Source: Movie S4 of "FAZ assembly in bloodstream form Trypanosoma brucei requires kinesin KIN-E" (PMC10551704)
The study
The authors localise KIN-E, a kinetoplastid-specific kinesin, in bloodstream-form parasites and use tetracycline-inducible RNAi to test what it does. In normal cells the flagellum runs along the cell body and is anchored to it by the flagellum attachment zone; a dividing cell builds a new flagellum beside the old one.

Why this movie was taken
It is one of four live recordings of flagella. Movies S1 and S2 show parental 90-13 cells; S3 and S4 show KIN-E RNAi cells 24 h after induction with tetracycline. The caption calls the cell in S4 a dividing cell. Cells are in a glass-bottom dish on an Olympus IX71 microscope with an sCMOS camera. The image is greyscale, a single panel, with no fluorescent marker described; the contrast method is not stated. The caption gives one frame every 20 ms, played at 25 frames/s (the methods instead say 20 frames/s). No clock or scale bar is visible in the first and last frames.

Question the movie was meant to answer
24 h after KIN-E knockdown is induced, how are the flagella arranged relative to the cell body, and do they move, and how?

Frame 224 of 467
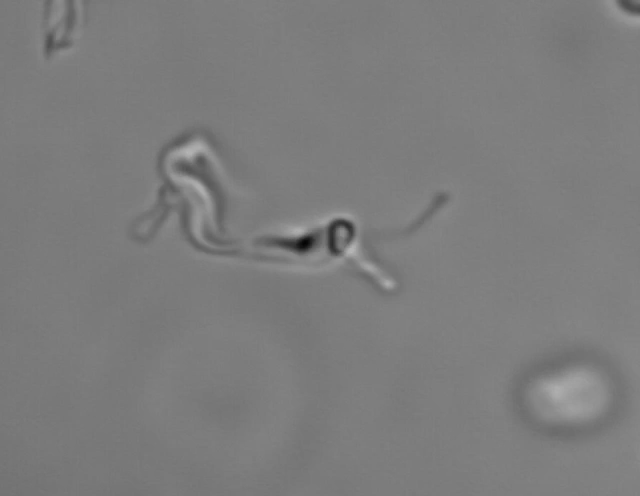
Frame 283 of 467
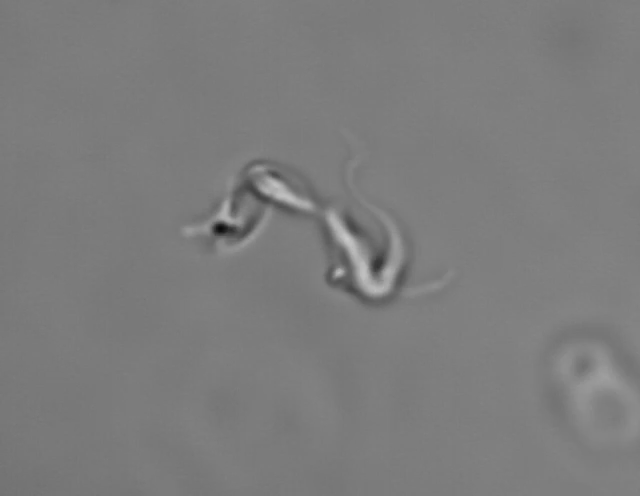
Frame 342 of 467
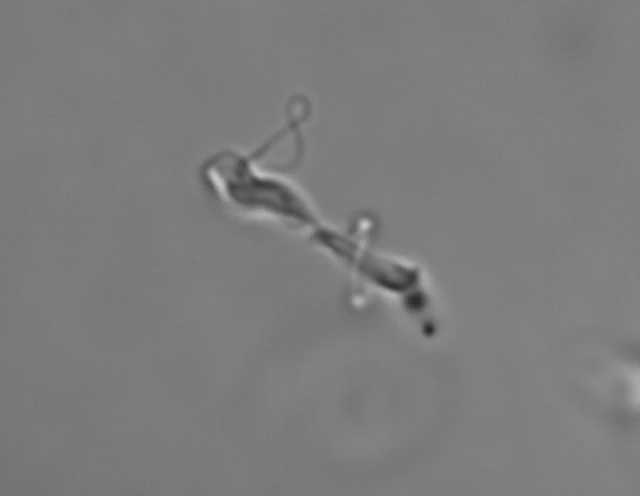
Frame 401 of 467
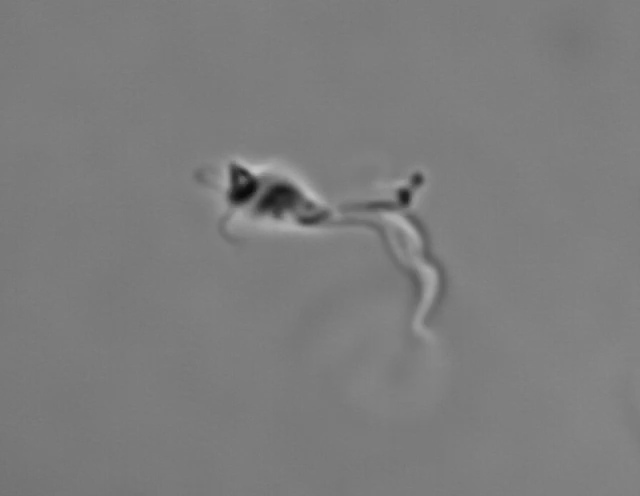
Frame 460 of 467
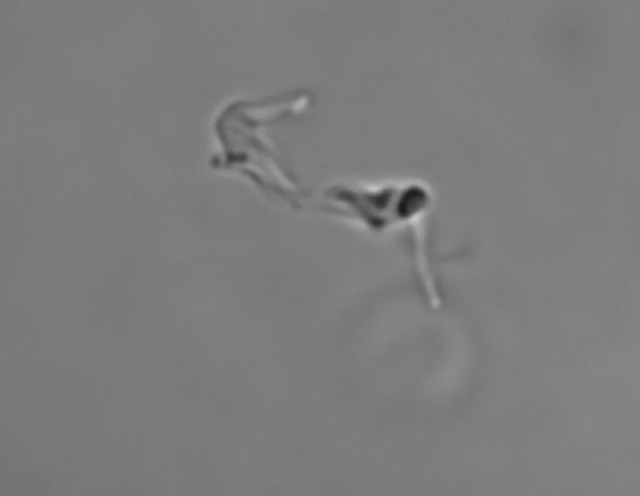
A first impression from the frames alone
The two daughters seem to lose flagellar attachment over different lengths: nearly all of it in one, only beyond the shoulder in the other. Seen: in frames 240, 253, 413 and 440 the right-hand daughter's filament diverges from the body close to the tether. The left-hand daughter's filament leaves a node at the bend of its body in frames 224, 307, 320, 342, 427 and 467. Known: the flagellum normally exits a pocket near the posterior and is anchored along the flank by an attachment zone built during each cycle. Inference: within one joined pair, attachment-zone growth may have stopped at different points, for example because the two flagella were started at different times after knockdown, or one flagellar exit may be displaced. Two attachment lengths in sisters sharing a knockdown history could separate failure to start the attachment zone from failure to extend it.

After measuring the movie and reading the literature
Joined daughters' loose flagella leave at different points
In one abnormal dividing trypanosome lacking KIN-E, each joined half carries one apparently attached flagellum and one loose one, and the loose one usually appears to leave near the join in one half but about halfway along the body in the other.

The test that would settle this, labels for attachment zone, pocket and basal body, cannot be run on this unlabelled movie. What follows concerns one joined pair.

A dividing parental trypanosome in movie S2 looks simple: two bodies joined at a waist, one flagellar tip at each far end. The KIN-E RNAi pair in S4 differs. Each body still ends in a waving flagellum, but each also carries a loose, beating strand, giving four free ends. The first reader described only the loose strands.

The reported asymmetry is present. In frames chosen for readability, the loose strand leaves the right daughter's outline at a median of 18 px from the waist (0.13 of body length, 12 frames) and the left daughter's at 102 px (0.51, 13 frames). Because those frames were chosen, I also took every tenth frame. Both exits were readable in about 12 of 42: the left was farther in nine, about equal in two and nearer in one. Neither count was blind. The outline exit depends on pose: three left readings fall to 77, 42 and 30 px, and four right readings rise to 39-59 px. A dark node persisting at the left shoulder suggests projection is not the whole story.

The interpretation is less secure. Both fixed cells in Fig. 3B have a new flagellum leaving mid-body with a stretch of FAZ behind it, which favours partial attachment in the left daughter. But nothing in S4 shows that its strand is anchored between waist and shoulder. Visible free lengths are about equal (left 133-162 px; right 142-149 px, apart from one uncertain 224 px trace), so the left flagellum is longer or its base is farther forward. A displaced pocket is plausible in cells that make four flagella and segregate kDNA poorly. The proposed cause, different start times after knockdown, is untested; a referee noted generally that asynchronous cells lose KIN-E at different cycle stages.

The authors already call S4 an unusual abnormal dividing cell with two attached and two detached flagella and report partial detachment. In all seven figures and the supplement passages read I saw no comparison of the two daughters. Both modes are known in this life stage: after FLA3 knockdown, new flagella attach and then detach, or never attach. What remains new is their apparent coexistence in one pair.

I conclude: observation confirmed in one cell, reading partly supported, modest interest.

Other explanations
1. Displaced left pocket or basal body, with the flagellum loose from its exit. For: equal free lengths; a four-flagella cell with four pocket collars and abnormal kDNA segregation occur after RNAi (Fig. 5). Against: Fig. 3B shows mid-body departure with a proximal FAZ. About 0.25.
2. Projection or overlap: the left strand is loose from near the tether but lies along the body. For: outline exit ranges 30-115 px on the left and 13-59 px on the right; a strand visibly runs along the right body in 205; 3 of 12 systematic frames show no left excess. Against: 10 of 13 left readings at 81-115 px in varied poses, and a persistent shoulder node. About 0.15-0.2.
3. The loose strand is each daughter's only flagellum (implied by the first reader). Against: tip flagella on both bodies, and the authors' count of two attached and two detached. Under 0.05.
4. The strand near the tether belongs to the left daughter or the joint. For: in 61 it starts at the very end of the left body. Against: in 135, 404, 413 and 440 it starts on the right side of the waist. About 0.1, overlapping with the others.
5. Mechanical peeling from handling or beating. Not excluded; no progressive peeling is evident over the frames viewed.

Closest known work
Nearest: PMC3546053 (opened), FLA3 RNAi in bloodstream forms. New flagella are 'frequently initially attached' then detach while growing, or 'in many cases' never attach; old ones stay attached; multiple beating detached flagella. What is left as new: both apparent modes side by side in one joined pair (n = 1) under a different knockdown, unlabelled.
PMC10551704 (source, opened): partial detachment, FAZ interruption, four-flagella S4 cell; no sister comparison seen.
PMC4541047 (opened): FLAM3 loss shortens FAZ; flagellar detachment and cytokinesis failure in bloodstream forms.
PMC5358337 (opened): FAZ10 RNAi, figure legends mark partially or fully detached flagella in bloodstream cells.
PMC4519002 (search opening only): a kinesin needed for flagellum attachment and positioning.

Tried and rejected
Shoulder node as a fixed landmark in every frame: rejected; exit falls to 77, 42 and 30 px in frames 146, 250 and 432, and frame 210 reverses the order. One flagellum per daughter: rejected, four free ends. A third loose flagellum on the right daughter (frames 66, 76, 80, 439): not established; one strand looping behind the body explains it. Using total length to separate partial attachment from a displaced pocket: inconclusive, projected lengths only. Physical scale: none visible in the movie, so pixels and body fractions are used. Statistical test across frames: not reported, frames are repeats of one cell and chosen by eye.

